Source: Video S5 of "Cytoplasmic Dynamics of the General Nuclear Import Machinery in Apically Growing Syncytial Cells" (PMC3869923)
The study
The authors film fluorescently tagged nuclear import proteins (karyopherins) in living vegetative hyphae of the filamentous fungus Aspergillus nidulans, whose cells are multinucleate and grow at the tip. They test how the cytoskeleton and its motors relate to where these proteins are found and how they behave.

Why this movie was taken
It belongs to the motor-mutant experiments. The hypha lacks uncA, the gene for kinesin-3, a microtubule motor (ΔuncA). It expresses KapA::mRFP, the importin-α homologue (a cargo adapter for nuclear import, earlier described as nucleoplasmic) fused to a red fluorescent protein. Single panel, shown in grey; the signal appears inverted, so darker should mean more KapA::mRFP, although the caption does not say so. The printed clock is in seconds, from 0.00 to 7.20, over 49 frames (about 0.15 s apart); playback is 7 frames per second. No scale bar is visible in the frames shown.

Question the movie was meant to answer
In a hypha without kinesin-3, where is KapA::mRFP found, and do its accumulations change position over several seconds, and if so how far and in which direction?

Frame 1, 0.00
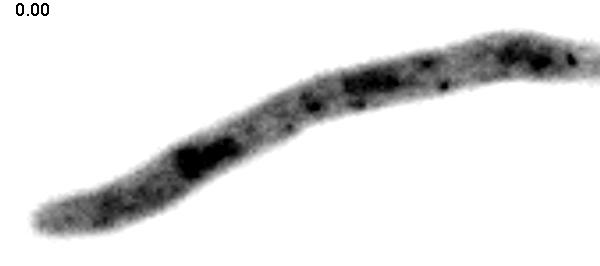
This is the growing end of an *Aspergillus nidulans* hypha: one tubular cytoplasm shared by several nuclei, its rounded apex free and its older part continuing out of the field. KapA, importin-α, binds cargo carrying a nuclear localization signal and, together with importin-β, takes it through nuclear pores. In the general model, RanGTP releases the cargo inside and KapA is exported for reuse [PMC7891619], so its distribution reflects a continuing cycle. Microtubules run along the hypha as tracks; UncA is known to carry vesicles, and probably endosomes, along them toward the tip [PMC3282709]. Removing it tests whether KapA accumulations depend on that transport, though dynein, kinesin-1 and a second kinesin-3, UncB [PMC3237463], remain.

At time zero KapA::mRFP is concentrated in three large bodies spaced along the hypha, most likely nuclei, the first lying well behind the apex and looking uneven or divided. The enrichment is modest: the two rear bodies carry only about one and a half times the signal of the nearby cytoplasm, and this weaker pool reaches the tip without a strong apical cap. Several compact foci lie between and beside the large bodies, some near the cortex. They are too small to be ordinary nuclei, and could be KapA-containing cytoplasmic structures or mRFP held in vacuoles or endosomes. One frame cannot show whether any of them moves.

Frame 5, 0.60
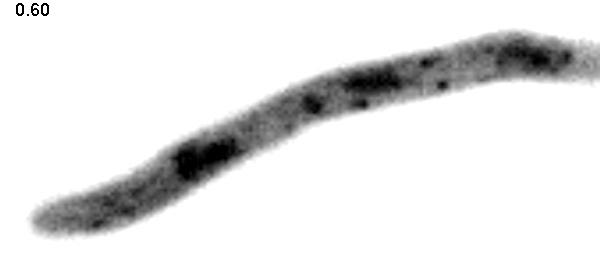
Over this 0.6 s the KapA foci make no runs along the hypha, but one creeps. The focus behind the rearmost nucleus edges about 0.3 µm toward the apex (taking the hypha as 2.5–3 µm wide), roughly half its own width. The cortical pair behind the middle nucleus, the focus beneath that nucleus and the larger one just ahead of it keep their places, so the hypha itself is not drifting. In other *A. nidulans* work an endosome ran along microtubules at more than 2 µm/s [PMC2884189], which would have carried a focus over 1 µm in this time. These foci are therefore probably tethered or between runs; so short a window cannot tie their stillness to the loss of UncA.

The three presumed nuclei also hold position and keep their KapA. The grain inside the rearmost one and in the tip cytoplasm reshuffles from frame to frame, as noise over a mobile pool would. The creeping focus and a small cortical one between the first two nuclei look weaker, perhaps through a small change in depth.

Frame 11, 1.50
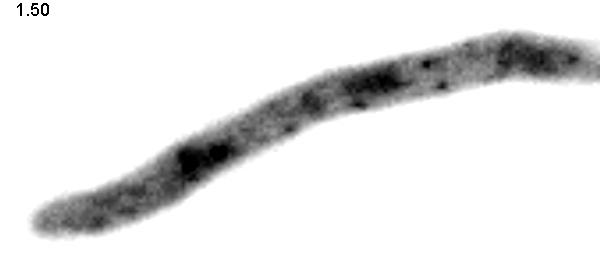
The KapA focus that had crept toward the apex now returns: the one behind the rearmost nucleus moves about 0.4 µm backward between 0.90 and 1.35 s and settles where it began. It is therefore rocking within a small area, as a loosely tethered body would. The pair behind the middle nucleus, the focus beneath it and the larger one ahead of it keep their places. An endosome at the speed quoted earlier would have gone nearly 2 µm, so tethering or idling fits better than transport. That does not show that UncA normally moves them.

The small cortical focus between the first two nuclei strengthens again from 0.75 s where it was, so its weakening was fluctuation, probably a small shift in depth, rather than departure. The larger focus ahead of the middle nucleus becomes paler and more diffuse at 1.50 s without leaving a track, so it may be drifting out of focus.

The nucleus nearest the apex stays in place with two lobes, which could be one nucleus with a KapA-poor region or two close nuclei.

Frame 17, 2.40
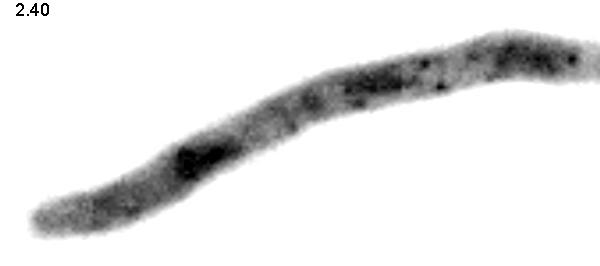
One KapA focus begins to creep backward while the others remain at their sites. The small cortical focus between the first two nuclei shifts about 0.25–0.3 µm away from the apex, mostly from 1.95 s, which is less than its own width. The pair behind the middle nucleus, the focus beneath it and the one behind the rearmost nucleus move by no more than about 0.1–0.2 µm. A continuously transported endosome would by now have covered about 5 µm since the start, so this is local displacement, by jostling, a loose tether or a weak pull.

Contrast also changes: the focus behind the rearmost nucleus becomes more distinct, while the one beneath the middle nucleus flickers. Such individual changes lie on top of a slow fading of the whole hypha, about 12% so far, which is probably mRFP bleaching; small movements in depth are the likely cause of the rest.

The split in the nucleus nearest the apex, clear at 1.50 s, deepens and shallows within single frames, about as much as the grain does, so it does not yet separate one nucleus from two. All three presumed nuclei stay in place and keep KapA, so nuclear accumulation persists without UncA.

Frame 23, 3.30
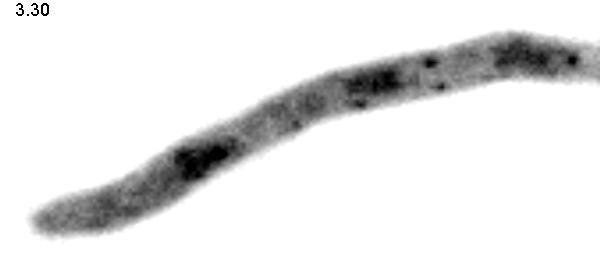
Two KapA foci creep backward while their neighbours stay put. In the cortical pair behind the middle nucleus, the member nearer that nucleus fades around 2.70–2.85 s, then sharpens again about half its own width farther from the apex. The cortical focus between the first two nuclei continues the shift it had begun and stops by about 3.15 s. With the hyphal width assumed earlier, each moves about 0.3 µm in this 0.9 s, far below the endosome speed quoted. The other pair member, the focus beneath the middle nucleus and the nuclei hold position, so this is neither drift of the hypha nor a flow that sweeps everything along. Confined jostling, local flow or a weak motor pull could explain it; such small steps cannot show directed transport.

The focus beneath the middle nucleus strengthens, fades and strengthens in place, again suggesting depth changes. The larger patch ahead of that nucleus stays diffuse, with no traceable departure. The three presumed nuclei remain stationary and KapA-rich.

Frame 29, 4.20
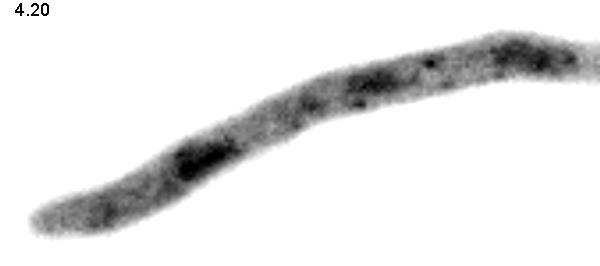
One KapA focus makes a small move away from the apex, but no accumulation makes a sustained run. In the pair behind the middle nucleus, the smaller member, on the same flank as the focus beneath that nucleus, stays almost still until about 3.75 s. It then shifts backward by about half its own width and fades by 4.20 s, while its larger partner and the focus between the first two nuclei hold the positions they had reached. With the hyphal width assumed earlier, that is about 0.25–0.3 µm in roughly 0.4 s, slower than the endosome speed quoted. A short dynein-driven pull is possible, but fading blurs its position, so jostling or a change in depth fits equally well.

At 4.20 s the focus behind the rearmost nucleus and the one between the first two nuclei also weaken, whereas the patch ahead of the middle nucleus becomes more compact. Small depth shifts probably contribute; bleaching alone would not be so selective. The three presumed nuclei keep their positions and KapA enrichment, though a steady level says nothing about how fast KapA cycles through them.

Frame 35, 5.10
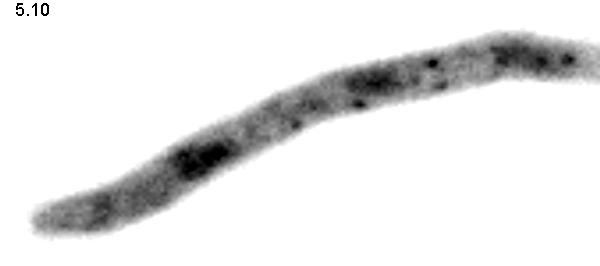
The KapA focus that had shifted backward now returns toward the apex, so it is wandering within a small area rather than travelling. This smaller member of the pair behind the middle nucleus regains contrast and shifts tipward by about half its own width, mostly between 4.35 and 4.65 s, which puts it back where it had been for the first 3.75 s. Its larger partner holds its place to within about 0.1 µm, so the hypha itself did not drift. With the hyphal width assumed earlier, the step is about 0.25–0.3 µm. The reversal weakens the earlier suggestion of a dynein pull and fits a loosely tethered body; it also shows that small tipward displacements can occur without UncA.

The foci behind the rearmost nucleus and between the first two nuclei sharpen again, so their fading at 4.20 s was not departure and was probably a depth shift. The patch ahead of the middle nucleus spreads and pales without a traceable exit. All three presumed nuclei stay in place and remain KapA-rich.

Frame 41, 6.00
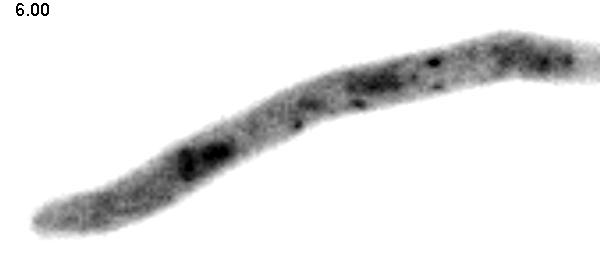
The two KapA foci behind the middle nucleus now move in opposite directions along their own flanks and draw level. The smaller member pales from 5.25 to 5.55 s and then creeps about 0.25–0.3 µm toward the apex, farther tipward than it has been at any earlier time. Its larger partner edges about 0.1 µm the other way, continuing a slow backward creep. At the start the smaller one lay about 0.6–0.7 µm behind the larger; by about 5.85 s they are side by side. Opposite motion rules out bulk flow or drift as the whole cause, and points to separate tethers, separate motor pulls or independent diffusion. Even so the pace, about 0.3 µm/s, is far below that of a running endosome.

The focus between the first two nuclei fades and strengthens in place, and the patch ahead of the middle nucleus stays diffuse, consistent with structures moving through the focal depth. The focus behind the rearmost nucleus blurs at 5.70 and again at 6.00 s but is distinct between, so it is not lost.

The nucleus nearest the apex again shows two unequal KapA-rich lobes, notched at 5.85 s and clearly parted at 6.00 s. A shallow KapA-poor waist inside one nucleus, possibly the nucleolus, would look like this, although two touching nuclei are not excluded. All three nuclei still retain KapA.

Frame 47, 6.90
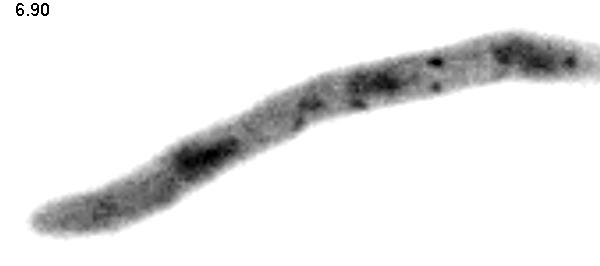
The KapA pair behind the middle nucleus finishes changing places along the hypha. The smaller member continues about 0.2 µm farther toward the apex until 6.30 s and then stops, while its larger partner creeps about 0.15–0.2 µm away from it. By 6.90 s the smaller one lies about 0.3 µm nearer the apex than the larger, the reverse of their order at the start. The other foci hold position within about 0.1 µm, so these are individual movements, probably of loosely tethered or slowly pulled bodies.

The focus behind the rearmost nucleus is distinct again by 6.15 s in its old place, so its blur at 6.00 s was not a loss. The focus between the first two nuclei pales and lengthens along the cortex, while the patch ahead of the middle nucleus becomes somewhat more compact by 6.75 s; tilt or depth shifts probably explain both.

The cleft in the nucleus nearest the apex becomes shallow by 6.75 s, but it flickers from frame to frame, so this does not decide between one nucleus and two.

Over 6.9 s an endosome running continuously above 2 µm/s would cover some 14 µm, yet the followed foci have moved well under 1 µm, in either direction. Nuclear KapA accumulation persists without UncA, but attributing the foci's slowness to its loss needs a wild-type comparison.

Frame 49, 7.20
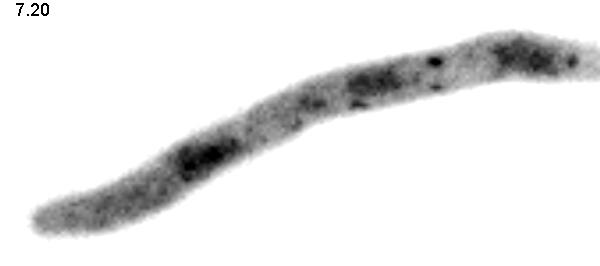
The system barely changes in these last 0.3 s: the KapA foci stay where they are and none starts a run. Both members of the pair behind the middle nucleus, the focus beneath that nucleus and the one behind the rearmost nucleus remain in place within about 0.1–0.2 µm. The focus between the first two nuclei is pale at 7.20 s, but it has faded and returned before, so this is not evidence of departure.

KapA inside the middle nucleus looks more evenly spread, a change too close to the frame-to-frame grain to mean redistribution.

Over the full 7.2 s, this ΔuncA hypha keeps KapA enriched in three stationary presumed nuclei above a cytoplasmic pool, with foci that creep without running. Relative to the start, the focus between the first two nuclei ends about 0.7–0.8 µm and the larger pair member about 0.6 µm farther from the apex, and the smaller pair member about 0.4 µm nearer it. Nuclear accumulation therefore does not strictly require UncA, although its level could still depend on it. Whether the foci would run if UncA were present, and what they are, this movie alone cannot say.

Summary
KapA, importin-α, carries cargo into nuclei and is then recycled to the cytoplasm, so its distribution reflects a continuing cycle. Throughout 0.00–7.20 s, this ΔuncA hypha concentrates KapA::mRFP in three stationary bodies, most likely nuclei. A weaker cytoplasmic pool reaches the tip without forming a strong apical cap. The whole hypha fades steadily by about 19%, nuclei and cytoplasm alike, so the paler nuclei at the end are explained by bleaching rather than by loss of KapA.

Small foci between the nuclei make no run but do creep. The focus between the first two nuclei moves backward mainly from 1.95 to 3.15 s. In the pair behind the middle nucleus, the larger member creeps backward from about 2.40 s to the end; the smaller one steps backward and returns between 3.75 and 4.65 s, then moves tipward from about 5.10 to 6.30 s, so the two draw level near 5.85 s and end in reversed order. The focus behind the rearmost nucleus rocks by about 0.4 µm and returns, and the one beneath the middle nucleus stays.

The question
The movie answers this partly. Without UncA, KapA occupies presumed nuclei, diffuse cytoplasm and several small foci. The nuclei do not move. Net displacements are about 0.7–0.8 µm away from the apex for the focus between the first two nuclei, 0.6 µm away for the larger pair member and 0.4 µm toward the apex for the smaller, at no more than about 0.3–0.7 µm/s. These distances assume a 2.5–3 µm hyphal width, as there is no scale bar. No run was found in the cytoplasm behind the tip or between the first two nuclei; a focus less than half as strong as those seen would have been noticed there at about 1.3–4.7 µm/s.

Two other movies of the paper give context, each from a single hypha. In its KapA::mRFP movie without a named motor mutation, faint patches run near the tip in both directions at about 3–4 µm/s if the hypha is equally wide, and nuclei hold about three times the cytoplasmic signal, against at most about 1.8 times here. This fits reduced transport and weaker nuclear enrichment in ΔuncA, though expression and display may differ. In its ΔuncA movie of KapB::GFP, however, some foci still run toward the tip at about 3 µm/s, so loss of UncA does not abolish every run of import-protein foci. A second kinesin-3, kinesin-1 and dynein remain.

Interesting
First, the two members of the pair pass each other on opposite flanks. Bulk flow or drift of the hypha alone would not explain this; separate tethers, local motor pulls or diffusion could. I am sure of the displacements and unsure of the cause. Tracking many foci in wild type, ΔuncA and dynein mutants, with and without microtubule depolymerization, would test it.

Second, after allowing for bleaching, the larger pair member ends about 1.5 times more contrasted than it began, while its partner does not change. It could be gaining KapA or moving into focus; I favour focus. Fast z-stacks and photobleaching of single foci would separate these, and endosome and vacuole markers would identify the structure.

Third, the nucleus nearest the apex has two lobes joined by a shallow waist. Its apparent opening at 1.50, 4.05 and 6.00 is largely frame-to-frame grain; averaged over several frames the waist persists, and it shows best late, when the signal is less saturated. A KapA-poor nucleolus or two touching nuclei would both fit, and this movie does not decide. Histone and nucleolar markers imaged in three dimensions would.

